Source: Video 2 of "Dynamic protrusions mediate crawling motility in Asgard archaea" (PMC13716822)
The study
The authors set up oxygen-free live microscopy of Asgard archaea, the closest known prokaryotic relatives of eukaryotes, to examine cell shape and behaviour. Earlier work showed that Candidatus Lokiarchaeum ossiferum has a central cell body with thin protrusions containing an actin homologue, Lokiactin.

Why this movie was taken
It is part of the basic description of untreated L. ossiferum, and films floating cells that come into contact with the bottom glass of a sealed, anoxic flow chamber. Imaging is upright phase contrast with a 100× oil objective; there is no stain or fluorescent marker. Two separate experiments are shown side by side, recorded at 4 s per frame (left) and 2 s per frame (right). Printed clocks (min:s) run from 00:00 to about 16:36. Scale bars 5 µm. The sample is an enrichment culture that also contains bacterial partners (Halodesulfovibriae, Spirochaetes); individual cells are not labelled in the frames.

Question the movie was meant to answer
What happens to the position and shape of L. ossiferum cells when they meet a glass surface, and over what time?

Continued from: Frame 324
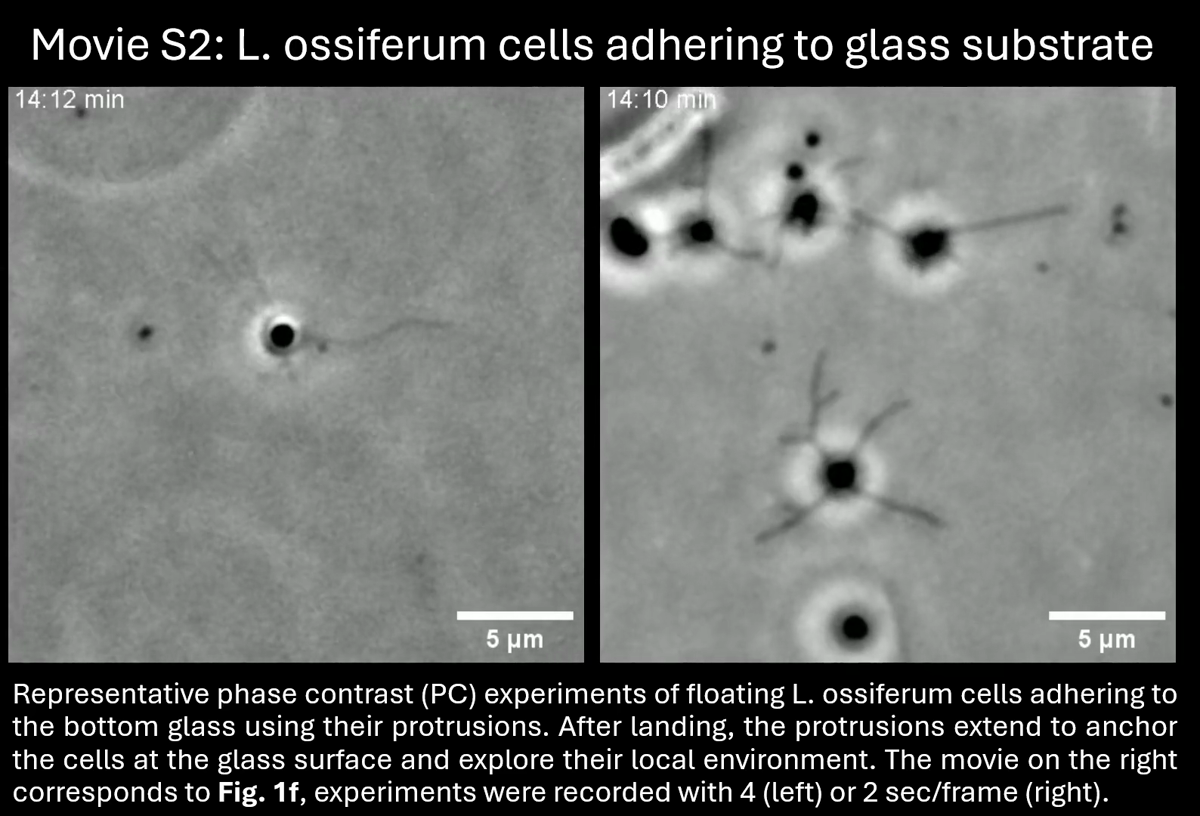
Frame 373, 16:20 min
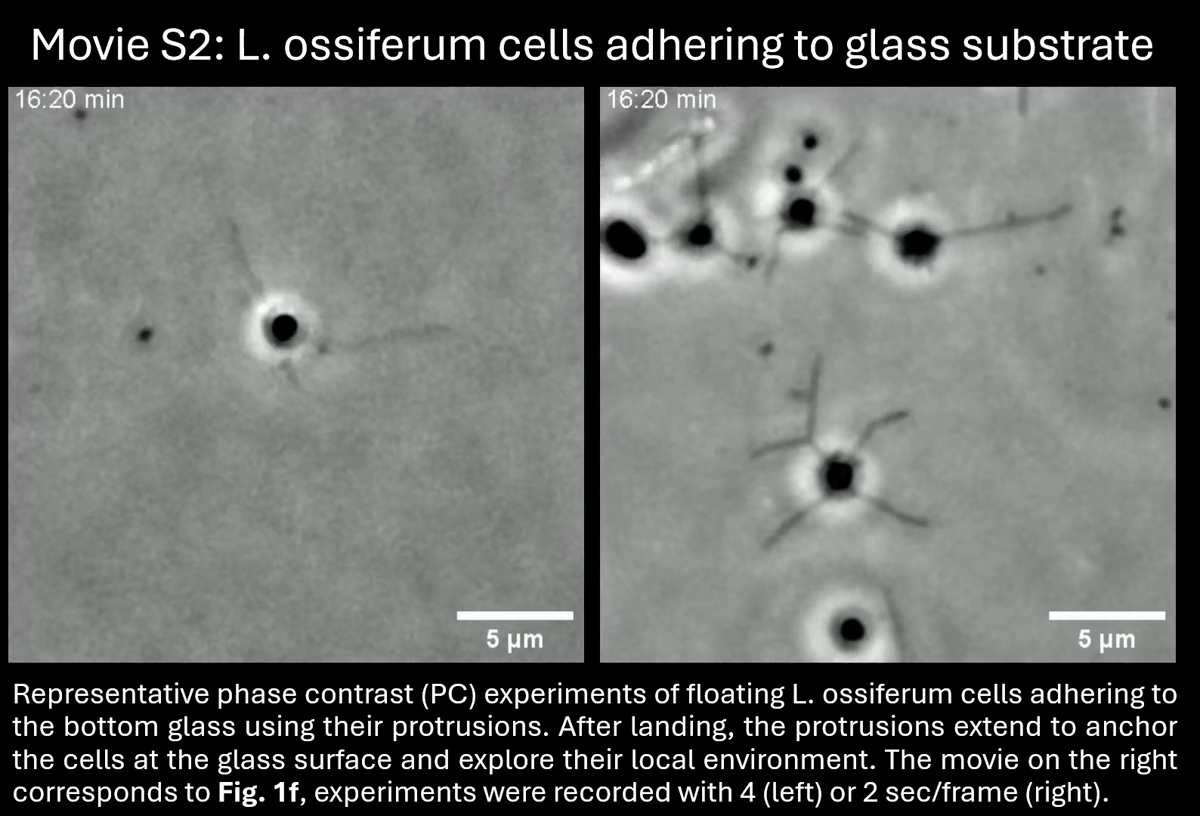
The anchored Lokiarchaeum cells have passed from spreading to local rearrangement: bodies shift no more than about 0.4 µm while side branches and individual protrusions keep moving. On the right-hand cell, the tip of the upper process nearly keeps its place, but its side branch slides along it. The branch point moves about 0.7 µm farther out by 14:30, lingers there, and from 16:10 starts back toward the body. Meanwhile the branch repeatedly collapses to a compact bead and reopens: on the opposite side at 14:40, a bead at 14:45, a branch at 14:55, a bead at 16:05 and 16:15, and a branch again at 16:20. Such quick reversals fit one twig swinging into and out of the image plane better than repeated loss and budding. The process sharing the upper one's base lengthens from about 1.5 to 2.6 µm.

The newcomer's outward tip nearly stops, gaining only about 0.3 µm in two minutes, so its steady growth has stalled; the body slides a similar distance toward the cluster. A small twig or bead now marks this process too.

On the left, the 7 µm process persists while another, reaching about 5 µm, gradually sharpens on a different flank, by growth or by settling into focus.

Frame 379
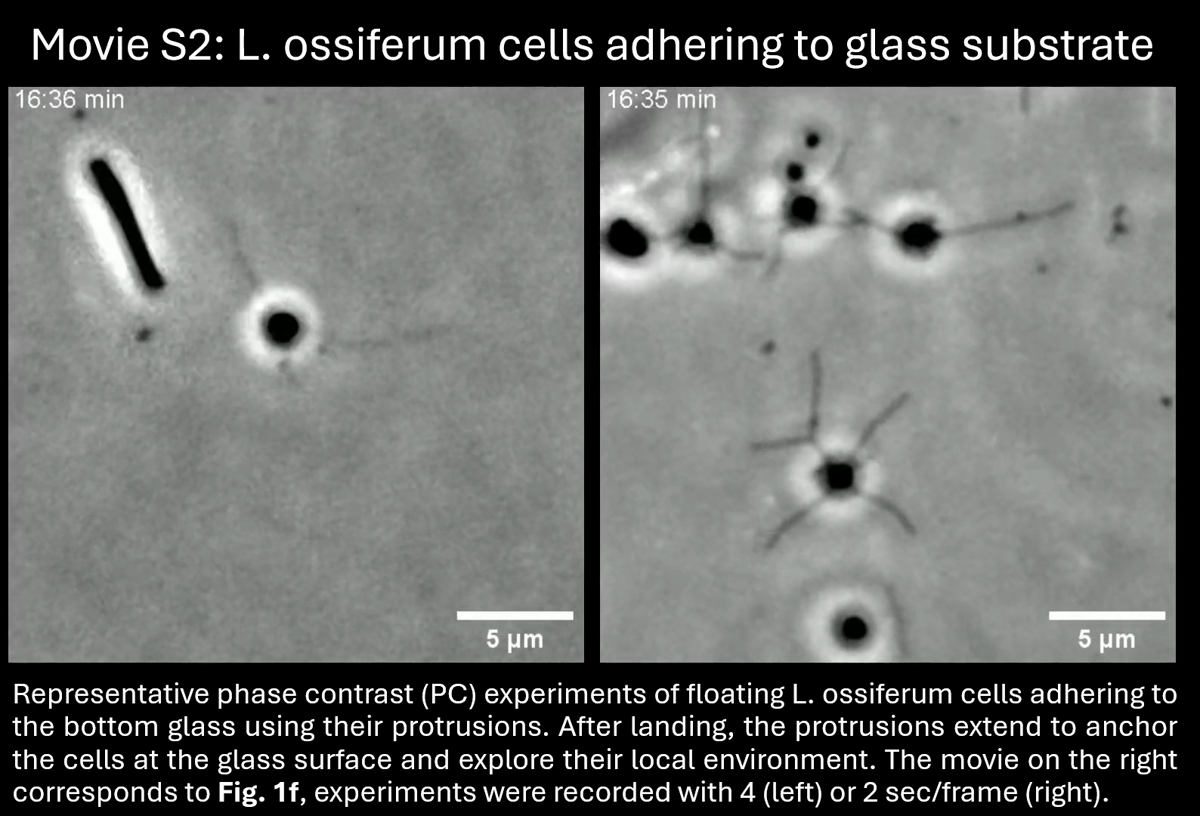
The anchored Lokiarchaeum cells end the movie still held at the glass, with bodies moving no more than about 0.3 µm while free parts of their protrusions flex within seconds. On the right-hand cell, a kinked process straightens by 16:30 and its tip swings about 1 µm. The side branch on the upper process is not lost: its attachment point moves about 1.4 µm toward the body in 15 s, still a short twig at 16:30 and a dark bead near the base by 16:35. This is faster than the growth of the processes seen here, so transport along the process, or an unzipping fork, is likelier than disassembly and rebuilding; no driving motor is visible.

On the left, a rod about 6 µm long enters by 16:32 and lies beside the anchored cell at 16:36. If it is the same rod, it covers roughly 20 µm in 4 s along its own axis, far beyond diffusion, so it is probably a swimming bacterial partner; Halodesulfovibriae are candidates. The anchored cell stays put as it arrives.

Overall, drifting cells took minutes of failed contacts to attach, then extended protrusions over about ten minutes, while their bodies remained compact.

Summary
*L. ossiferum* cells attach in stages: they drift down, touch the glass reversibly, hold, then spread protrusions from a body that stays compact. Early on, Brownian motion probably moved the cells. The right-hand cell reached the focal plane with protrusions already out at 00:35–00:50, 01:55 and 02:40, and slipped away each time. The left-hand cell landed by 03:20, the right-hand cell held from about 03:40, and a third held from 09:15 beside the cluster. Held cells still crawled: measured against particles on its glass, the left body moved about 3 µm between 04:20 and 16:36, in bursts with pauses, and the third moved about 1.7 µm toward the cluster. Field drift was small and did not cause this.

Protrusions spread around the bodies by 05:00–06:28. The third cell gave the best evidence for growth: its opposite processes lengthened together, and the outer one went from about 2.4 to 6.2 µm between 09:55 and 14:10, then stalled. Other protrusions swung, shortened or apparently branched. Lokiactin may support this growth, but nothing here labels it.

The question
The movie answers this partly, and clearly for position. Wandering cells became confined at the glass after minutes of failed contacts (00:35–02:50, then 03:20–04:20) and stayed until 16:36, moving only by slow crawling. Shape changed through protrusions: a short crown became fewer, longer, widely spread processes of about 4–7 µm over roughly 10 minutes (compare 02:50, 09:55 and 16:35), while bodies showed no obvious flattening.

It cannot show which protrusions bear the load, when each first touched, or what drives them. Some apparent lengthening may be tilting into focus. Three followed landings give no reliable landing rate, and identity rests on shape.

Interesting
First, touching was not enough: the right-hand cell escaped at least three times before holding. Adhesion may need several simultaneous contacts or slow bond formation. Repeated contacts are fairly certain, the cause is not. Counting contacts by interference reflection microscopy, on glass of varied coating, would separate these.

Second, a side branch travelled along the right-hand cell's upper process. It began as a bead near the base at 13:05, moved nearly 3 µm outward by 14:30, lingered, then came back almost 2 µm between 16:10 and 16:35 while the body stayed still. It alternated between bead and twig and changed sides within 5 s. Branched, bulbous protrusions are known from fixed cells [PMC9834061]. The travel is fairly certain; whether a twig is carried along, or two processes zip and unzip, is not. Fast three-dimensional membrane and Lokiactin imaging, followed by cryo-tomography of the same cell, could tell.

Third, the right-hand body slid toward and then away from its longest process (08:15–09:30) while the tip kept roughly its place and neighbours did not move. The process may bear tension or pay out. The sliding is fairly certain, active force speculative. Severing the process by laser, or perturbing actin with an inhibitor shown to act on Lokiactin, would test it.

